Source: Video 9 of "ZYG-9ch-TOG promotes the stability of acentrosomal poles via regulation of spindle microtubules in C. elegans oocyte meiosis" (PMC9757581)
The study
The authors use auxin-inducible degradation to remove the microtubule-associated protein ZYG-9 from C. elegans oocytes, which build meiotic spindles without centrosomes, and test what it does for spindles and their poles.

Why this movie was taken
It is the no-auxin control for experiments on monopolar spindles. The oocyte is metaphase-arrested (Metaphase I) and treated with klp-18(RNAi), used to generate spindles with a single pole. It was dissected into control Meiosis Medium (vehicle, no auxin) and filmed immediately. Left panel: mCherry::tubulin (microtubules). Right panel: degron::GFP::ZYG-9 in the same oocyte. Both are shown in grey. According to the methods, images are maximum intensity projections of the whole spindle from spinning disk confocal stacks (typically 10-15 planes, 1 µm apart, every 15-30 s; the exact interval for this movie is not stated). The printed clock is min:sec, 00:00 to 14:00. Scale bar 5 µm.

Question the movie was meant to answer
Without auxin, does the organisation of a monopolar spindle, or the ZYG-9 signal on it, change over the filming period, and if so how?

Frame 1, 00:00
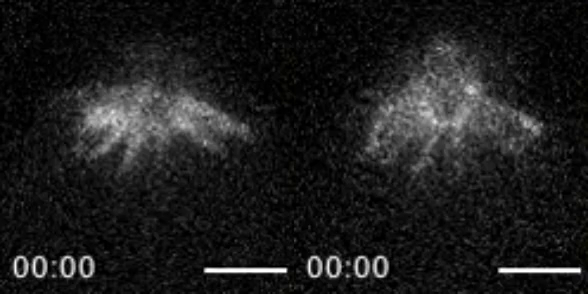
The oocyte holds a meiosis I spindle that it has built without centrosomes. In these oocytes, microtubules form around the chromosomes, motors sort them, and their minus ends are gathered into two poles. Other work shows that kinesin-12 KLP-18 pushes minus ends outward during this sorting. When it is depleted, minus ends instead collect at one pole and plus ends point outward, with chromosomes typically held away from the pole among the outer bundles (chromosomes are unlabelled here). ZYG-9 belongs to the XMAP215 family, whose members bind tubulin and promote microtubule growth, and it is normally enriched at acentrosomal poles. Degrading it with auxin would ask whether a single pole still needs it once formed. Here, without auxin, ZYG-9 should persist, so this oocyte shows how a monopolar spindle behaves on its own during arrest and filming.

At the start, the microtubules already form a one-sided fan, with several bundles splaying from a broad, diffuse centre and ending in separate tips. ZYG-9 is clearly present along the same bundles, and it extends further into the apex, where tubulin is faint. That apex is probably the pole, with minus ends gathered there, although microtubule polarity is not visible directly. The fan's asymmetry may partly reflect viewing angle in the projection.

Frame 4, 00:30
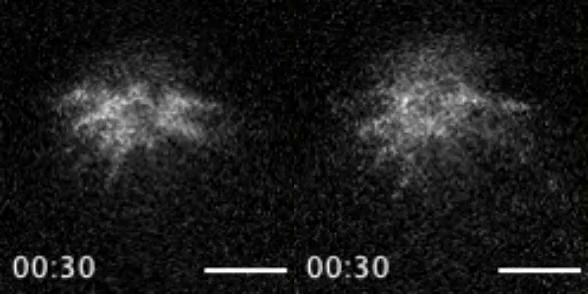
The monopolar spindle keeps its one-sided fan, but its bundles rearrange within 30 s. The outer bundles now lie closer to the level of the apex, most clearly on one flank, so the fan looks flatter, while its span shrinks from about 10 to 9 µm. Of the bundles pointing away from the apex, several blur together while one still projects clearly. The whole spindle also moves by nearly 1 µm, but a slide or a turn within the image plane would not narrow it. It may have tilted or moved in depth just after dissection, which would foreshorten its arms, or bundles may be pivoting about a common base as microtubules grow, shrink and are re-crosslinked. The projection cannot separate these.

ZYG-9 follows one flank bundle and the projecting one, which supports its association with the spindle rather than free cytoplasm, but it is fainter along the opposite, raised flank. Its apical signal is now a softer dome, without the earlier point. With tubulin still faint there, this probably reflects reorientation or noise rather than ZYG-9 loss, and one interval cannot establish a trend.

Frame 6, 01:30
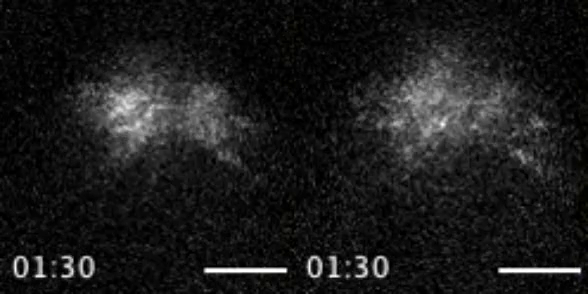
The monopolar spindle stays one-sided, but its microtubules now lie in two unequal groups: a compact, brighter one and a looser one on the opposite flank, joined by a thin strand. The gap between them was already hinted at. The bundle that projected away from the apex at 00:30 shortens or blurs by 01:00 and is no longer distinct, while another becomes clear at the outer edge of the looser group. This could reflect bundles being turned over and crosslinked sideways into fewer clusters, or the fan tilting so that bundles overlap differently. Tubulin and ZYG-9 both shift slightly toward the looser flank, so some whole-spindle movement is likely.

ZYG-9 marks the emerging bundle by 01:00, when tubulin there is still faint, and it bridges the gap more evenly than tubulin does. Its apical dome persists, which weakens any reading of the softening at 00:30 as loss and suggests that the two groups still share one pole.

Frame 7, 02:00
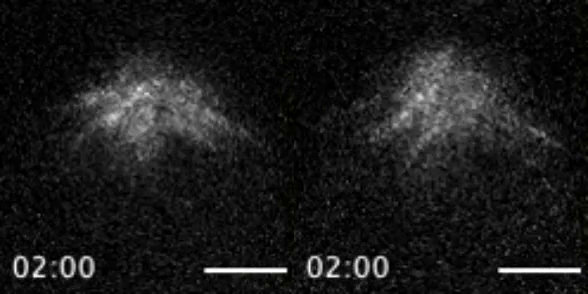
The monopolar spindle closes back into a single fan within 30 s. The two microtubule groups at 01:30 are now joined by a continuous arch of tubulin, with both flanks sloping away from the apex and a short, diffuse bundle projecting between them. The split was therefore transient, which argues against my suggestion that bundles were being sorted into fewer lasting clusters. Because the flattening since 00:30 has also reversed, rocking of a largely intact fan is a likely explanation, although bundles pivoting about a shared pole could contribute.

ZYG-9 again rises to a distinct peak beyond the brightest tubulin, supporting reorientation or noise, rather than loss, as the reason it softened at 00:30. It also marks thin bundles on both flanks, the outermost reaching about as far as faint tubulin. The inner bundles match less well between channels, perhaps because the spindle moved between exposures. So far, without auxin, the single pole and its ZYG-9 persist while the arms shift.

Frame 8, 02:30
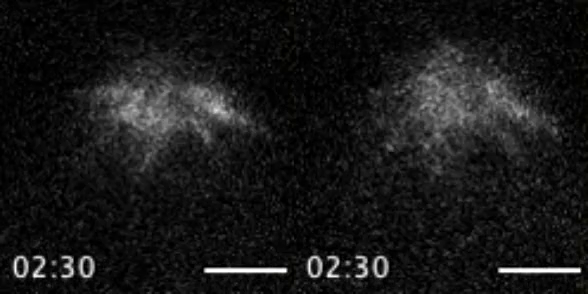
The monopolar spindle opens again without losing its single-sided form. Its tubulin arch thins near the middle, leaving a broad, diffuse group beside a compact flank bundle that is now brighter. Two thin bundles stand out away from the apex, one long and faint below the broad group and one short on the inner side of the compact flank. Microtubules may be growing or bundling there, but a small tilt that separates overlapping bundles in projection would look the same. Both flanks again lie slightly closer to the level of the apex, which fits repeated rocking or pivoting better than progressive splitting.

ZYG-9 brightens along the same compact flank and is faintly detectable at the tip of the long thin bundle, so the two channels match better than at 02:00. On the opposite flank its distinct streaks blur. ZYG-9 still fills the apex beyond the main tubulin, so without auxin the probable pole keeps it while the arms fluctuate.

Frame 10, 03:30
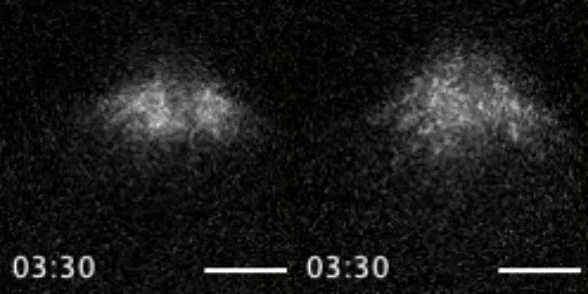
The monopolar spindle spreads back into a fan by 03:00, then draws into two compact groups of microtubules by 03:30, joined by fainter tubulin. At 03:00 thin bundles taper out on both flanks and another projects between the groups. Thirty seconds later these are faint or lost, while tubulin within the groups is brighter. Bundles may have shortened, but arms tilting toward the viewing axis would also look shorter and stack their signal into compact masses. Because similar gaps opened and closed earlier, this again looks like fluctuation rather than lasting division. The gap recurs in roughly the same part of the fan, so it could be space between bundles, perhaps occupied by an unlabelled chromosome, but this is a guess.

ZYG-9 marks the flank tips at 03:00, then forms a broad dome that spans the tubulin gap and still reaches beyond the tubulin into the apex. This favours one shared pole that retains ZYG-9, with no sign of a second pole.

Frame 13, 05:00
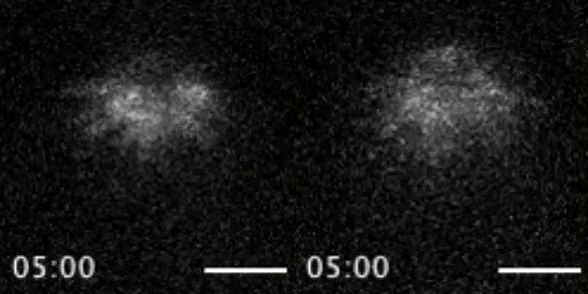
The monopolar spindle keeps its microtubules in two unequal groups through this interval, so the gap lasts longer than the brief openings before it. That weakens my reading at 03:30 of a quick fluctuation. The groups' centres stay about 3.3–3.6 µm apart, but by 05:00 tubulin fills the gap on the side away from the apex, leaving it open mainly toward the apex. Meanwhile the compact group loses its sloping outer arm, clear at 04:00, and rises toward the level of the apex. The whole spindle moves more than 1 µm toward the broader group, yet that drift alone would not raise one group. Arms pivoting about a common base could, though tilt could contribute.

Thin bundles remain short-lived. One projects away from the apex at 04:30, faintly in tubulin and more clearly with ZYG-9, and is indistinct by 05:00, when another extends sideways from the broader group. Growth and shrinkage, or movement in depth, could explain this turnover.

ZYG-9 spans the gap throughout and still caps the apex beyond the main tubulin, supporting one shared pole without clear ZYG-9 loss.

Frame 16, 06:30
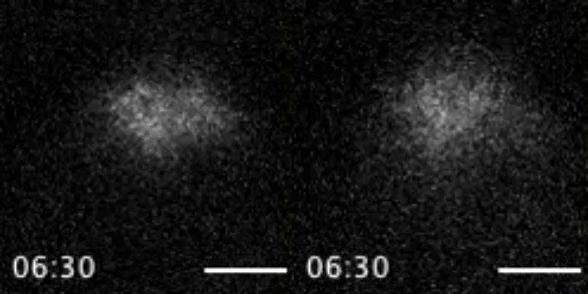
The monopolar spindle closes its gap again, this time mainly because the compact group loosens. That group dims and spreads by 05:30, while tubulin fills in between the two groups. By 06:30 the microtubules form one broad mass, with the former compact flank now a fainter shoulder sloping away from the apex. The longer-lasting gap was therefore also reversible. Bundles may be losing crosslinks or turning over, but an arm swinging out of alignment with the viewing axis would also dim and spread.

A thin bundle projects away from the apex at 06:00, with faint ZYG-9 along it, and blurs into a short bulge 30 s later, so individual bundles remain short-lived.

ZYG-9 loses its distinct apical patch and becomes a smoother dome, but still extends beyond the main tubulin. Tubulin also looks softer and somewhat dimmer, so bleaching or drift in depth is likelier than selective ZYG-9 loss. One-sided organisation persists, with no second pole visible.

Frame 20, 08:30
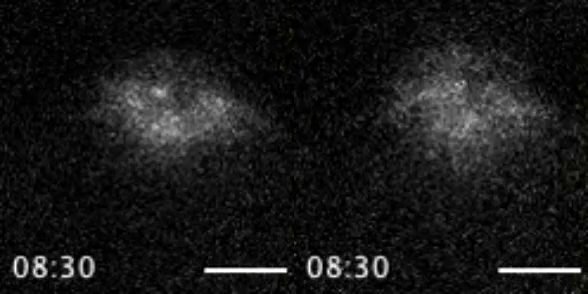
The monopolar spindle keeps rearranging its bundles around one apparent pole. It stays a broad mass through 07:30, its flanks drawing out into tapered arms, then opens a sharp tubulin gap at 08:00 that largely closes by 08:30. The groups now join mainly on the side away from the apex, leaving a dim notch facing it. Recurrence in roughly the same place fits a persistent space between bundles, revealed and hidden as arms pivot or the fan tilts; cycles of crosslinking are possible, but a chromosome there remains a guess.

ZYG-9 bridges the gap at 08:00, marks the extending flank arm, and by 08:30 shows a similar notch and a diffuse projection away from the apex. Small bright foci appear in both channels beside the notch, but their imperfect overlap and brief appearance make them weak evidence for a new structure. The apical ZYG-9 dome persists, and detail has returned in both channels, so the softness at 06:30 was probably movement in depth more than bleaching.

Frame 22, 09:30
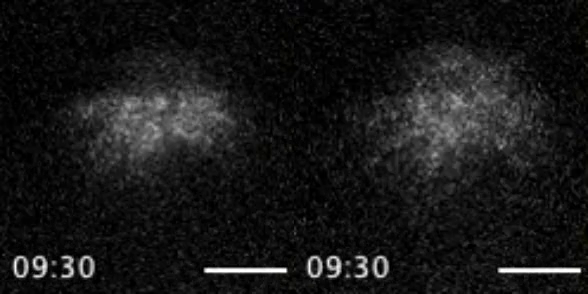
The monopolar spindle returns to a fan whose arms open away from the apex. At 09:00 its microtubules still meet mainly on the far side, leaving a notch toward the apex, while one flank sends out a thin sideways arm and the opposite arm shortens. By 09:30 the two groups join closer to the apex, and the clearer notch faces away from it. Both channels also shift toward the extending flank, so some of this is whole-spindle movement. A three-dimensional fan tilting in projection could flip the notch this way, as could bundles pivoting or turning over. Tubulin stays slightly weaker between the same two groups at 09:00 and 09:30, so only the open side of the gap changes. A persistent space between bundle groups therefore remains possible, but nothing here shows whether a chromosome fills it.

ZYG-9 has a lower outline at 09:00, then again forms a broad dome beyond the main tubulin, with faint arms sloping down both flanks and one bundle projecting away from the apex. Its strength at the apex relative to the rest of the spindle hardly changes. The foci at 08:30 cannot be followed, so they were probably transient overlaps or noise. Without auxin, ZYG-9 and one-sided organisation still persist.

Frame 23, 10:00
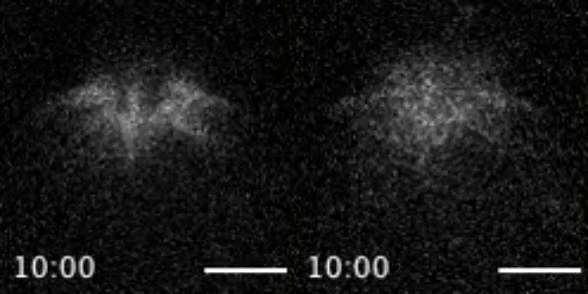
The monopolar spindle separates into at least three bundle groups within 30 s while keeping its one-sided form. A central wedge of microtubules now tapers to a point away from the apex, between one flank arm drawn out sideways and an opposite group that forks into a sideways and a sloping prong. Dim spaces on either side of the wedge open toward the apex. The "two groups" in earlier notes were therefore probably several bundles overlapping in projection. Both flanks lie closer to the level of the apex, as in earlier flattenings, so a tilt or arms pivoting could have separated them; growth or tighter crosslinking could also have sharpened the wedge.

ZYG-9 marks thin arms on both flanks and, faintly, the wedge's tip, so the three projections are probably real bundles. It also fills the tubulin-poor spaces and still caps the apex in a somewhat lower, broader dome. That favours one shared pole and, without auxin, no clear ZYG-9 loss.

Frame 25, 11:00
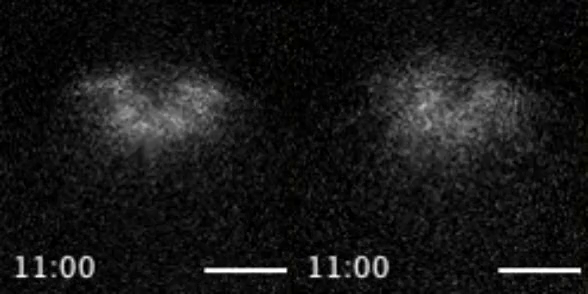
The monopolar spindle gathers its separate bundle groups into one mass by 10:30, then opens it into a shallow V by 11:00. The central wedge loses its sharp tip and leaves only a short, diffuse projection away from the apex. Both flanks now lie nearer the apex than the middle of the microtubule mass does, with a wide notch between them. The same apex-facing notch appeared at 08:30–09:00 and then reversed, so this is probably another swing of a three-dimensional fan, tilting or with its arms pivoting. Shortening of the wedge's microtubules could contribute.

ZYG-9 first draws into a compact dome and its thin flank arms fade, then spreads sideways with tubulin. It fills more of the notch than tubulin does, but dips there too, so the apical cap is less distinct and the pole harder to place in this view. Its overall signal remains strong, and a similar dip recovered earlier, which argues against ZYG-9 loss. No second pole is evident.

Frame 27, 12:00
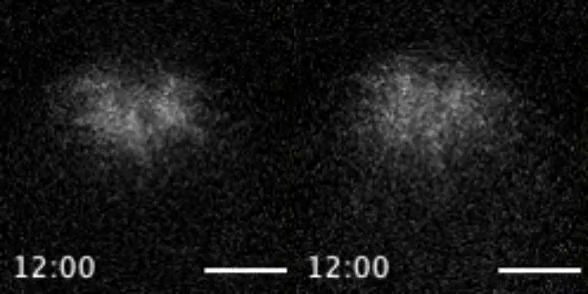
The monopolar spindle still shows its V after a minute, but the V narrows. At 11:30 its microtubules remain joined mainly on the side away from the apex, with a deep notch, and one flank sends out a faint sloping arm. By 12:00 that flank is a compact group, while the other is broader and tapers to a diffuse point away from the apex, and the notch between them is a narrower, shallower cleft. The V is therefore not just a momentary swing, though it may already be closing. Both channels move a little over 1 µm toward the broader flank, so the whole spindle drifts, and tilt or pivoting arms could explain the new outline as well as bundle turnover could.

ZYG-9 fills the notch by 11:30 as a smooth dome, then dips only slightly there at 12:00 and again reaches beyond the tubulin into the apex. This supports reading the 11:00 dip as reorientation rather than loss. Neither signal weakens by more than a few per cent over this minute, so there is no sign of selective ZYG-9 loss here. No second pole is evident.

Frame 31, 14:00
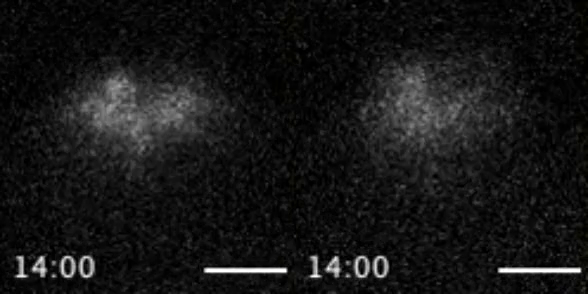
The monopolar spindle keeps rearranging to the end of filming without settling into a new organisation. Its cleft narrows by 12:30 and arms slope out on both flanks at 13:00. By 13:30 the microtubules form one flattened mass, so the V at 12:00 was reversible. At 14:00 an apex-facing notch reopens: the broader group raises a blunt lobe toward the apex, the other flank lies lower, and a diffuse point projects away between them. This uneven swing fits arms pivoting or a tilted fan, though microtubule turnover could contribute.

The apical cap sinks from 12:30 onward in both channels, relative to the rest of the spindle. At 14:00 ZYG-9 follows the raised lobe and is weaker over the opposite flank, so the pole is hard to place. Tilt could lower the cap, but some loosening at the pole cannot be excluded. No second pole is evident.

Over 14 minutes without auxin, one-sided organisation broadly persists while its outline fluctuates. ZYG-9 stays on the spindle but ends at roughly half its starting signal, whereas tubulin keeps about 70%. In these last two minutes ZYG-9 falls by about a quarter and tubulin by less than a tenth. Faster bleaching of GFP or drift in depth may explain this, but a modest real decline in spindle ZYG-9 remains possible.

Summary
The oocyte builds its meiosis I spindle without centrosomes, so microtubule organisation depends on motors, crosslinkers and pole proteins. From other work, KLP-18 depletion leaves minus ends gathered at one pole with plus ends outward (PMC11398696); polarity and chromosomes are not visible here. At 00:00 the microtubules form a one-sided fan about 10 µm across, and ZYG-9 lines its bundles and reaches about 1.3 µm beyond the tubulin into the apex, probably the pole. The arms then rearrange reversibly: the fan splits at 01:30, recloses by 02:00, holds a longer gap from 03:30 to 05:00, merges by 06:30, and opens a sharp gap at 08:00. At 10:00 a central wedge separates two flank groups. A V appears at 11:00, narrows by 12:00, flattens by 13:30 and partly reopens at 14:00. The whole spindle often moves about 1 µm between frames. Tilt of a three-dimensional fan and arms pivoting about a shared base probably explain much of the change, with microtubule turnover contributing. ZYG-9 stays on the spindle throughout, although it dims more than tubulin and its apical cap ends low and lopsided.

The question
Without auxin, the monopolar spindle broadly keeps its organisation and its ZYG-9. Its outline fluctuates, but it neither falls apart nor forms an evident second pole. ZYG-9 persists from 00:00 to 14:00, at roughly half its starting signal at the end while tubulin keeps about 70%. In the companion auxin-treated monopole, by the same kind of measurement, more than 90% of the ZYG-9 signal is gone by 05:00 while tubulin holds, so the slow decline here is of a different order. Unequal bleaching or drift in depth could cause it, but a small real loss cannot be excluded. The apical cap flattens and recovers earlier (00:30 to 02:00; 11:00 to 11:30), but stays low in both channels from 12:30, so slight loosening or a lasting tilt is possible and pole stability is only partly answered. This is one oocyte in projection, and its values come from display images.

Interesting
1. ZYG-9 reaches beyond the main tubulin into the apex (00:00, 02:00, 10:00), so it may be held at the pole rather than simply tracking microtubule density. In oocytes with KLP-18, TAC-1 depletion removes ZYG-9 from poles but not from spindle microtubules (PMC9851561). In the companion control monopole carrying GFP::ASPM-1, the pole is also a broad cap, about 4 µm across. Confidence is moderate, as the tags differ in brightness. Test whether TAC-1 is also needed for ZYG-9 at a monopole.

2. The gap between bundle groups opens and closes within 30–60 s, sometimes lasting longer, yet usually reappears in the same part of the fan. A flexible pole, a chromosome between groups, or a hollow cone seen at changing tilt could produce it; the companion auxin-treated monopole looks like a ring late in its movie. Confidence in recurrence is high, in cause low. Image histone and tubulin in three dimensions at shorter intervals, and separate rigid rotation from relative arm movement.

3. Thin bundles with ZYG-9 along them, sometimes near their tips, appear and fade within about 30 s (02:30, 04:30, 06:00). ZYG-9 could support their growth or limit it: the family often promotes growth, but ZYG-9 knockdown has been reported to raise microtubule levels in these oocytes (PMC9851561). Confidence is low, because focus could mimic this. Track EBP-2 comets with ZYG-9, then compare growth with and without auxin.

